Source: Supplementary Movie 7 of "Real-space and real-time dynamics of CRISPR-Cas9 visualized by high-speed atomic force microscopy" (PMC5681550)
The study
The authors use high-speed atomic force microscopy (HS-AFM) to film single, unlabelled molecules of purified Streptococcus pyogenes Cas9, with or without guide RNA and DNA, in buffer at room temperature.

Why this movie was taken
It is part of the target-search experiments. A 600-bp double-stranded DNA, with one 20-nt target site and a TGG PAM 400 bp from one end, lies loosely on a mica-supported lipid bilayer in buffer with 2 mM MgCl2. Pre-assembled wild-type Cas9–RNA (final about 80 nM) was added during imaging. There is no fluorescence: colour is height, dark low and bright high. After a title card, three representative recordings are announced, presumably shown one after another in a single panel, so the clock may restart. Field 200 × 200 nm, scanned at 80 × 80 pixels, 0.15 s per frame, played at 2× speed; time in seconds is printed. White arrows, added by the authors, mark Cas9–RNA.

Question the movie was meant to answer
How does Cas9–RNA interact with the DNA, and where along it is it seen over time?

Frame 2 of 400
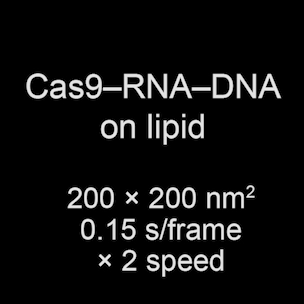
Cas9–RNA is a DNA-cutting enzyme steered by its guide RNA, and here it has to find one 20-nt target within 600 bp of duplex. From other work, the complex meets DNA mostly by three-dimensional collision, possibly with short slides, and first tests for an NGG PAM. Where it finds one, it melts the neighbouring duplex and pairs guide with target from the PAM-proximal end. A mismatch there usually means quick release; a full match gives a stable R-loop that lets the HNH and RuvC nuclease domains cut the two strands. This Cas9 is wild type and Mg2+ is present, so cleavage is possible in principle.

The DNA should be about 200 nm long, roughly the width of the field, with the target about two-thirds of the way along from one end. The lipid bilayer holds it loosely, so the protein can reach it and the DNA itself can move. The experiment asks whether Cas9–RNA touches and leaves, slides, or settles at one place. At 0.15 s per scan, the briefest PAM checks would probably be missed.

This frame is only the title card naming Cas9–RNA–DNA on lipid, so no molecule, binding state or position can be judged yet.

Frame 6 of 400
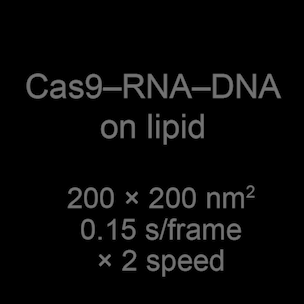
Neither Cas9–RNA nor DNA is in view yet, because the title card is only fading out, so this interval says nothing about binding, search or cleavage.

When the recordings begin, the two molecules should be easy to tell apart by height. Duplex DNA is about 2 nm across and should look like a low, flexible strand, whereas Cas9–RNA is a roughly 160-kDa protein carrying a folded guide and should stand out as a much taller particle about 10 nm or more wide. At 2.5 nm per pixel, roughly seven base pairs, a particle can be placed along the DNA, but PAM contact or guide–target pairing cannot be seen directly. How long a particle stays, and whether it stays about one-third of the DNA's length from an end, will be the indirect evidence for target recognition. The ends look alike, so position alone will be ambiguous.

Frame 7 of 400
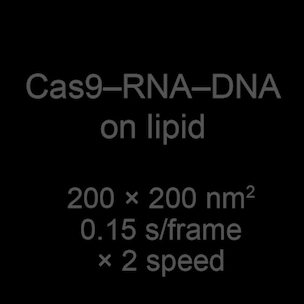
Neither Cas9–RNA nor DNA has come into view, since the title card is still fading, so this interval holds no evidence about search, binding or cleavage.

One point matters before the molecules appear. DNA held loosely on a bilayer can drift and bend by thermal motion, so a bound Cas9–RNA may be carried across the field without moving along the duplex at all. Sliding would have to show as a changing distance between the protein and the DNA ends, whereas a stably bound complex should keep that distance while both molecules wander together.

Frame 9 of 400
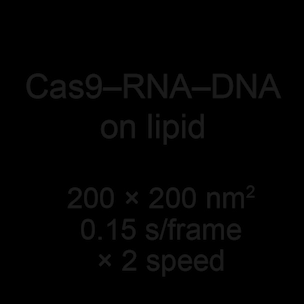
Neither Cas9–RNA nor DNA is visible yet, because the title card has only faded further, so this interval still says nothing about search, binding or cleavage.

Cutting may be hard to see even once the molecules appear. From other work, wild-type Cas9 usually keeps hold of both DNA ends for minutes to hours after HNH and RuvC have cut the strands, since the guide–target hybrid and the protein's contacts with the PAM side stay in place. A Cas9–RNA that remains on an apparently continuous duplex could therefore be either before or after cleavage. Only separation of the DNA into pieces of roughly 400 and 200 bp, about 135 and 70 nm long, would show a completed cut directly.

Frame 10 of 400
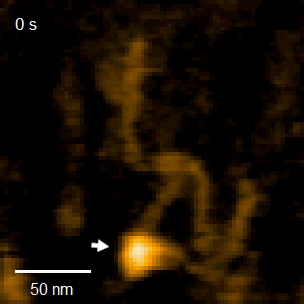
Cas9–RNA already appears to be in contact with DNA as the first recording opens, so this clip starts after the first encounter, or catches a passing contact. The arrowed Cas9–RNA stands well above the low duplex strands. One DNA arm runs from it up to a junction of strands, and a second may leave on its other side, which would suit internal binding with a bent duplex. The taper on that side could instead be scan lag behind a tall particle, and two DNAs meeting there would look similar.

The connected strands add up to roughly 300 nm, more than one 600-bp DNA, so at least two molecules probably overlap, and other fainter strands lie nearby. My earlier plan to place Cas9–RNA by its distance from the DNA ends therefore fails until the molecules separate. One scan cannot distinguish a PAM check from a stable R-loop; how long the contact lasts will be the first clue.

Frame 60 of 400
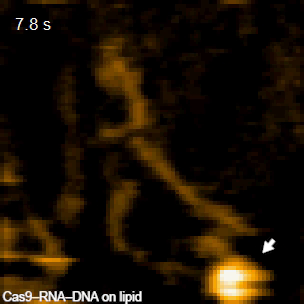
One Cas9–RNA keeps hold of the DNA while others only touch and go, as expected if most encounters in a target search fail. The first complex stays within about 10 nm of one spot from 0 to 6.75 s, although one duplex arm lets go of the strand junction by about 5 s and swings freely. Meanwhile brief marked streaks, only a scan line or so deep, show other contacts: two about 50 nm apart along the neighbouring duplex in successive scans (1.95 and 2.1 s), one near the junction at 4.65 s and one at the far end of the long duplex at 5.25 s. Each is gone from its place one scan later, so these look like failed collisions or PAM checks. The first two could be one complex hopping or two arriving.

Between 6.75 and 6.9 s, a single scan, the tall particle vanishes from its site and one appears roughly 65 nm away, at the other end of the strand it had held. A low strand still runs through the old site, so the particle was not carried along with the DNA, and no cut is shown there. The new particle is also taller and nearly twice as wide in area. A different or additional complex is therefore at least as likely as a slide, hop or strand transfer by the first, though overlapping duplex could also raise it.

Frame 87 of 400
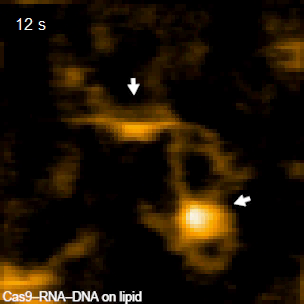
A second Cas9–RNA joins the DNA while the first stays put, and the two behave very differently. The first holds its place within about 10 nm from 7.8 to 10.8 s, although the long duplex arm bends and straightens. It then moves roughly 50 nm toward the middle of the field by 12 s, in steps of up to about 30 nm per scan, and becomes smaller in outline. The nearby strands rearrange with it and still reach it as a short arm and loops, so this shift looks more like a bound complex carried by drifting DNA than sliding. The shrinkage would fit loss of an extra complex or of overlapping duplex beneath it.

The newcomer is first marked on the long arm at 9.9 s, is gone at 10.05 s, and is present again in every scan from 10.35 s. It appears as broken, lower streaks, as expected for protein moving during a scan. From 11.1 to 12 s its distance from the first complex rises to about 135 nm and falls back to about 70 nm. The duplex arm swings out and back at the same time, so DNA motion explains at least part of this. Hopping, sliding or fresh binding from solution would also fit this restless, probably nonspecific association. Neither complex's position proves target recognition, and no cleavage is visible.

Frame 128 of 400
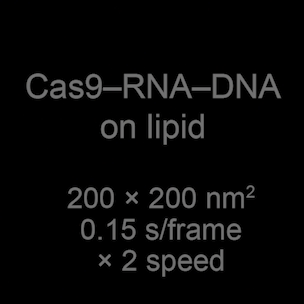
Both Cas9–RNA complexes now hold on, so the newcomer's restless phase has given way to an association lasting seconds, broken by one apparent lapse. From 12 to 17.25 s each shifts by roughly 25 nm, yet they stay roughly 70 nm apart while the duplex between them bends and the free arm beyond the newcomer swings around. This fits bound proteins carried by loosely held DNA better than continued long-range sliding, although a straight-line distance could hide short moves along a bent strand.

The newcomer still looks lower and streakier than the compact first complex, so it is probably looser or rocking during scans. At 17.4 s no tall protein stands at its place and only joined strands remain; one scan later a compact complex is back there. It may have been pressed flat, or have left and been recaptured or replaced.

Two strands run between the proteins and meet at the newcomer, so a crossing could help retain it without target pairing. Each DNA has only one target, so if both sit on the same molecule, at least one is off-target; two overlapping DNAs remain likely. The first complex is never seen to leave and no DNA separates before the title card returns.

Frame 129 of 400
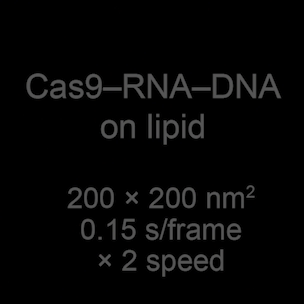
Neither Cas9–RNA nor DNA is visible while the title card fades between recordings, so this interval adds nothing about search, binding or cleavage. The two complexes from the first recording were still associated with DNA when it ended, and their fate is unknown.

The next recording probably shows different molecules, so I should not carry over identities, positions or dwell times. It gives an independent test of whether Cas9–RNA mixes long stays with abrupt shifts, or whether the crowded, overlapping strands of the first recording produced that pattern. A single, well-separated duplex would help most, because both ends could be traced. A complex that kept returning to, or staying at, about one-third of the length from an end would favour target recognition, while stops scattered along the duplex would favour nonspecific or PAM-linked contacts.

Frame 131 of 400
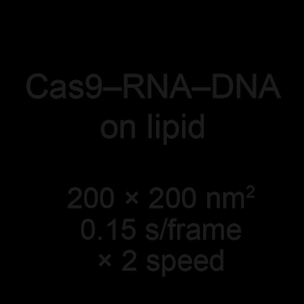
Neither Cas9–RNA nor DNA is visible, because the title card is only fading further, so this interval adds nothing about search, binding or cleavage.

One point bears on the next recording. With about 80 nM Cas9–RNA free in the buffer, a particle that vanishes from one site and appears at another need not be the same molecule, since one complex can leave while another arrives from solution. Unlabelled proteins cannot be told apart by height. Sliding would be best supported by a particle followed through successive intermediate positions along one traceable duplex. A jump with no intermediates would leave hopping, transfer between strands and exchange with solution all open, as with the first recording's 65-nm shift.

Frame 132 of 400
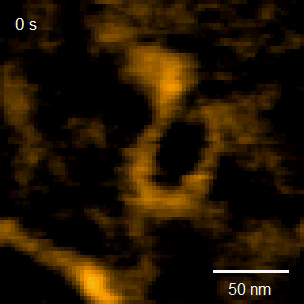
A new recording opens, and no particle is marked as Cas9–RNA, so it may start before a lasting encounter, giving the DNA-first view that the first recording lacked. One duplex appears to curl into an almost closed loop in the middle of the field, with an arm leading away from it. Its traceable path adds up to roughly 200 nm, about what a single 600-bp DNA should measure, although an overlap of two strands could look the same. Four persistence lengths of duplex can bend this far by thermal motion alone, so the loop needs no protein to hold it.

A separate strand crosses the corner of the field and runs out of view, so its ends cannot be used. The tallest patches, on that strand and on the thickened arm above the loop, could be overlapping or moving duplex, or an unmarked Cas9–RNA. A single scan cannot decide; a compact peak that persists would favour protein.

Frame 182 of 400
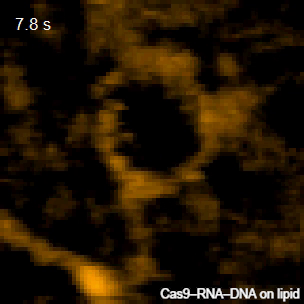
Cas9–RNA makes three fleeting contacts with the duplex, the touch-and-go encounters expected during target search. At 0.45 s a marked complex streaks the limb farther from the corner strand; at 0.75 s one lies on the opposite limb; at 2.55 s one touches the farther limb again, nearer the bend. Each is absent in the scans just before and after. The last is only about two scan lines deep, so it was under the tip for probably just a few milliseconds before moving off or being pushed away. In bacteria, PAM screening by catalytically dead Cas9 lasts about 17 ms per binding event [PMC6685946], so such visits should rarely survive to a second scan. Contacts scattered over both limbs look like nonspecific collisions or failed PAM checks, not a stable R-loop, and no sliding is resolved.

The duplex keeps writhing thermally. The loop widens, opens toward a V by about 6.5 s and partly closes again by 7.8 s, and no contact leaves a lasting break. The V traces about 180 nm, supporting one 600-bp DNA, although a faint strand below it leaves overlap possible.

The thickening above the loop changes shape but keeps its place. The peak on the corner strand also persists but is unmarked; fixed overlapping duplex or bound protein both remain possible.

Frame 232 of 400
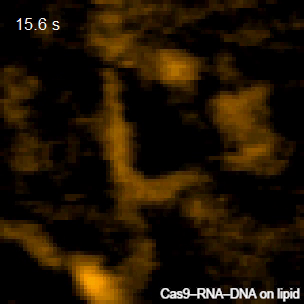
Cas9–RNA goes on sampling the DNA without staying: three more brief contacts are marked between 7.8 and 15.6 s. At 7.95 and 9.9 s a tall streak lies at the outer end of the limb nearer the corner strand, and at 13.65 s thin streaks lie on the other limb beside its patch. All are gone by the next scan, so they fit collisions or failed PAM checks. The two visits to the same limb end could mean that a stretch there is sampled more readily, but two events are too few to tell.

Between visits the duplex mainly flexes. The loop opens by 9 s into a U whose limbs lead toward two broad patches. The farther limb's end comes free of its patch at about 9.9–11.4 s, rejoins it by 11.85 s, and parts from it again by 15.6 s. This reversibility argues against cleavage; a limb swinging faster than the scan, or lifting off the bilayer, is likelier.

The patches stay in nearly the same place while the duplex moves, and similar low, unmarked patches lie on the bilayer in the study's companion Cas9–RNA recording. They are therefore probably material on the surface to which DNA can stick, rather than DNA itself. A faint strand persists from the U's bend toward the fixed corner peak, making overlapping DNAs more likely than one isolated molecule.

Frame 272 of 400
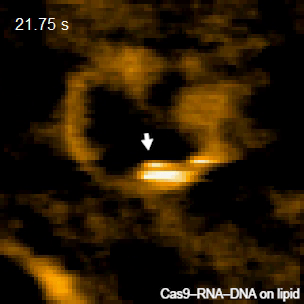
Cas9–RNA now engages the DNA much longer than in its earlier touch-and-go contacts, yet it still seems mobile. One more brief contact lands on the limb nearer the corner strand at 16.8 s and is gone by 16.95 s. The other limb meanwhile reconnects to its patch, further arguing that its gap was not a cut.

From 18.6 s Cas9–RNA is marked on that other limb in nearly every scan through 21.75 s. It starts beside the patch, lies about 35 nm nearer the loop's bend at 18.9–19.2 s, is not seen at 19.35 s, and returns at 19.5 s. At 19.8 s two peaks stand about 40 nm apart. One complex could have been imaged twice if it hopped during the roughly 20 ms between those scan lines; two complexes would look the same. By 20.25–20.4 s it is back at the patch, and from 20.55 s it sits mostly mid-limb, sometimes as a more compact peak. Its last 20-nm shift is largely drift, since the whole field moves the same way.

Repeated contact ranging over 50 nm or more of one stretch suggests nonspecific or PAM-linked sampling, by hopping, short slides or exchange with other complexes, possibly near the target. The broken, streaky signal does not yet support a settled R-loop, and no cleavage is visible.

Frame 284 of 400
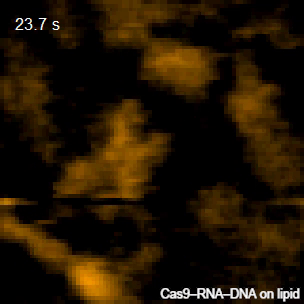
Cas9–RNA briefly settles on the duplex, and then the DNA parts where it was bound, the movie's first plausible cleavage event. At 21.9–22.05 s two tall peaks stand about 45–50 nm apart on the limb, so a second complex has probably joined. By 22.5 s a single large, compact peak spans several scan lines, as expected for tighter binding or for two complexes together. By 22.65–22.8 s the limb has come away from its patch, and Cas9–RNA goes with the opposite limb, first as moving streaks, then low at 23.1 s and tall again at 23.25 s. Only weak, unmarked streaks remain near that limb's end at 23.4–23.55 s, so it may have left, been displaced or been poorly resolved.

At 23.1 s the arms measure very roughly 75 and 120 nm, near the 70 and 135 nm expected from target cutting, but their outer ends are unclear, and the shorter one merges with the patch. They do not rejoin by 23.7 s, but earlier gaps also lasted over a second.

Cut SpCas9 usually stays long on its product [PMC12217974], although the study's close-up recordings on mica with Mg2+ do show a cut piece leaving. Tip force, loss of sticking to the patch or parting of two overlapping DNAs would look similar. The whole field also drifts by about 25 nm around this time, which is imaging, not biology.

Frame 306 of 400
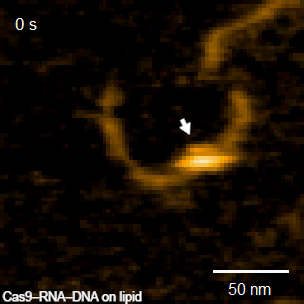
Cas9–RNA returns to the folded DNA and finally condenses on it, and the apparent break now looks less like cleavage. It is marked in every scan from 24 s, shifting along the lower edge of the DNA until 24.45 s. By 24.6 s it is about 45 nm away, where a small duplex ring and stem meet a curved tail, and it keeps within about 15 nm of there until 25.2 s. By 25.35 s it is about 45 nm further on, at the ring, and at 25.5–25.65 s it stands as one compact, very tall peak. Such short stops and jumps fit hopping, transfer between folded strands or fresh binding better than a settled R-loop; the last peak looks firmer but the recording ends too soon to tell.

The DNA stays apart from its former patch, but ring, stem and tail appear connected and total very roughly 180 nm, near one uncut molecule. That weakens my cleavage reading, though Cas9–RNA itself, or overlap, could be joining two pieces.

The third recording opens with Cas9–RNA already on a clearer, U-shaped duplex. Its arms measure roughly 55 and 105 nm, placing the protein about one-third along, as expected for the target. Yet the visible strand is shorter than 200 nm, and a faint possible link to a neighbour leaves one end uncertain.

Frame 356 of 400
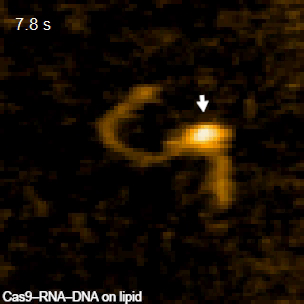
Cas9–RNA now stays at one place on a traceable duplex, the strongest sign of target recognition so far. The neighbouring strand has gone from view by 2.55 s, which removes the doubt about a link to it. A complex is marked in every scan to 7.8 s, and wherever the DNA can be traced clearly the arms measure roughly 95–120 and 40–60 nm. Cas9–RNA therefore keeps its place about 30% of the way along while the arms bend and swing, matching the target within tracing error and arguing against long-range sliding. The DNA usually traces about 145–170 nm, shorter than expected, perhaps because the protein hides some of it and its ends are moving.

Second complexes touch the same DNA twice, near the short arm's end at 0.3 s and near the long arm's end at 7.65 s. Both are gone a scan later, so away from the likely target Cas9–RNA does not stay.

The short arm swings to the opposite side within one scan, between 6.3 and 6.45 s, just as the protein looks much lower. The complex therefore does not hold the two arms at a fixed angle. The protein is low in a few other single scans too and recovers each time, so it probably rocks or is pressed by the tip. An R-loop is likely but not visible. Both arms stay attached, so the DNA could be intact or cut but still held.

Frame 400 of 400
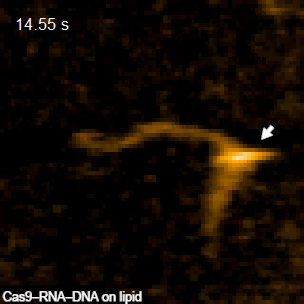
Cas9–RNA keeps its place on the duplex to the end, apart from a single scan in which it is not seen standing tall. It is marked from 7.95 to 9.9 s, at varying height. At 10.05 s only a continuous strand with a thickening at the protein's site remains, somewhat above the height of bare duplex, and by 10.2 s a complex is marked there again. A dip of one 0.15-s scan that leaves a thickening fits a bound protein briefly pressed flat or rocking better than departure, but release and recapture, or replacement by a new complex, cannot be excluded.

In the clearest later scans, between about 11.4 and 14.55 s, the protein again sits about one-third along, with arms of roughly 105–115 and 40–75 nm. That agrees with its earlier position and favours the target. The protein keeps changing height and often appears as narrow streaks, so it still rocks or is pushed by the tip.

The short arm is hidden at 11.25 s but reappears one scan later, so its loss was not cleavage. No pieces separate before the recording ends; cutting with both ends still held cannot be excluded.

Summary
Cas9–RNA finds its target by touching DNA, testing for a PAM and pairing its guide with the melted duplex; those steps come from other work and are not resolved here. Three recordings show many one-scan contacts and a few associations lasting seconds. In the first, one Cas9–RNA holds tangled duplexes from 0 to 6.75 s while others touch briefly at 1.95, 2.1, 4.65 and 5.25 s. By 6.9 s a taller, wider particle stands about 65 nm away. A second complex appears from 9.9 s and ranges widely, and both remain to 17.55 s, apart from one scan at 17.4 s when the newcomer is not seen. In the second, Cas9–RNA touches looped DNA seven times for single scans (0.45, 0.75, 2.55, 7.95, 9.9, 13.65 and 16.8 s), then occupies one limb from 18.6 s almost without a gap. The DNA comes away from a neighbouring patch at about 22.7 s, but may be one uncut molecule by the end. In the third, Cas9–RNA sits about one-third along a clearer duplex from 0 to 14.55 s, missing as a tall particle only at 10.05 s, while others touch the arms at 0.3 and 7.65 s. No cleavage is established.

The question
The movie answers this partly. Most contacts are lost within one 0.15-s scan and fall at scattered places (frames 23–44, 135–240, 308, 355), as expected for search by repeated collision. A few last seconds (frames 10–53, 54–123, 306–400). In the first two recordings, overlapping strands prevent mapping positions to sequence. The best positional evidence is recording 3, where arms of roughly 95–120 and 40–75 nm put the lasting complex near the expected target while contacts elsewhere on that DNA do not last. Target binding is therefore likely, and the authors describe the movie as showing specific binding, but R-loop formation is not visible and one traceable molecule is not a statistic. Sliding, hopping, strand transfer and exchange with free complexes cannot be separated. In the study's recording of Cas9 without RNA, tall signal can smear along much of the duplex, unlike this localized hold.

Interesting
First, the marked particle in recording 1 shifts about 65 nm in one scan near crossing strands, and the new one is nearly twice as large in area. This could be transfer between DNA segments, but another or additional complex binding is at least as likely. Dual-colour Cas9 on isolated versus crossed DNAs, after washing out free protein, would test this.

Second, protein that has stayed for seconds vanishes for exactly one scan and is back at nearly the same site in the next, at 17.4 s in recording 1 and 10.05 s in recording 3. In recording 3 a low thickening remains, so tip pressure or rocking seems likelier than release and recapture; confidence is moderate. Varying tip force and free Cas9 concentration, with a target-less control, would separate these.

Third, in recording 3 the short arm swings to the opposite side between 6.3 and 6.45 s, in the same scan in which the protein looks low, so the bound complex may act as a flexible joint. Confidence is high for the swing, low for its origin, since cutting, a rolling protein or tip contact could contribute. Arm-angle distributions for dCas9, wild-type Cas9 and bare DNA, with single-molecule FRET, would test it.

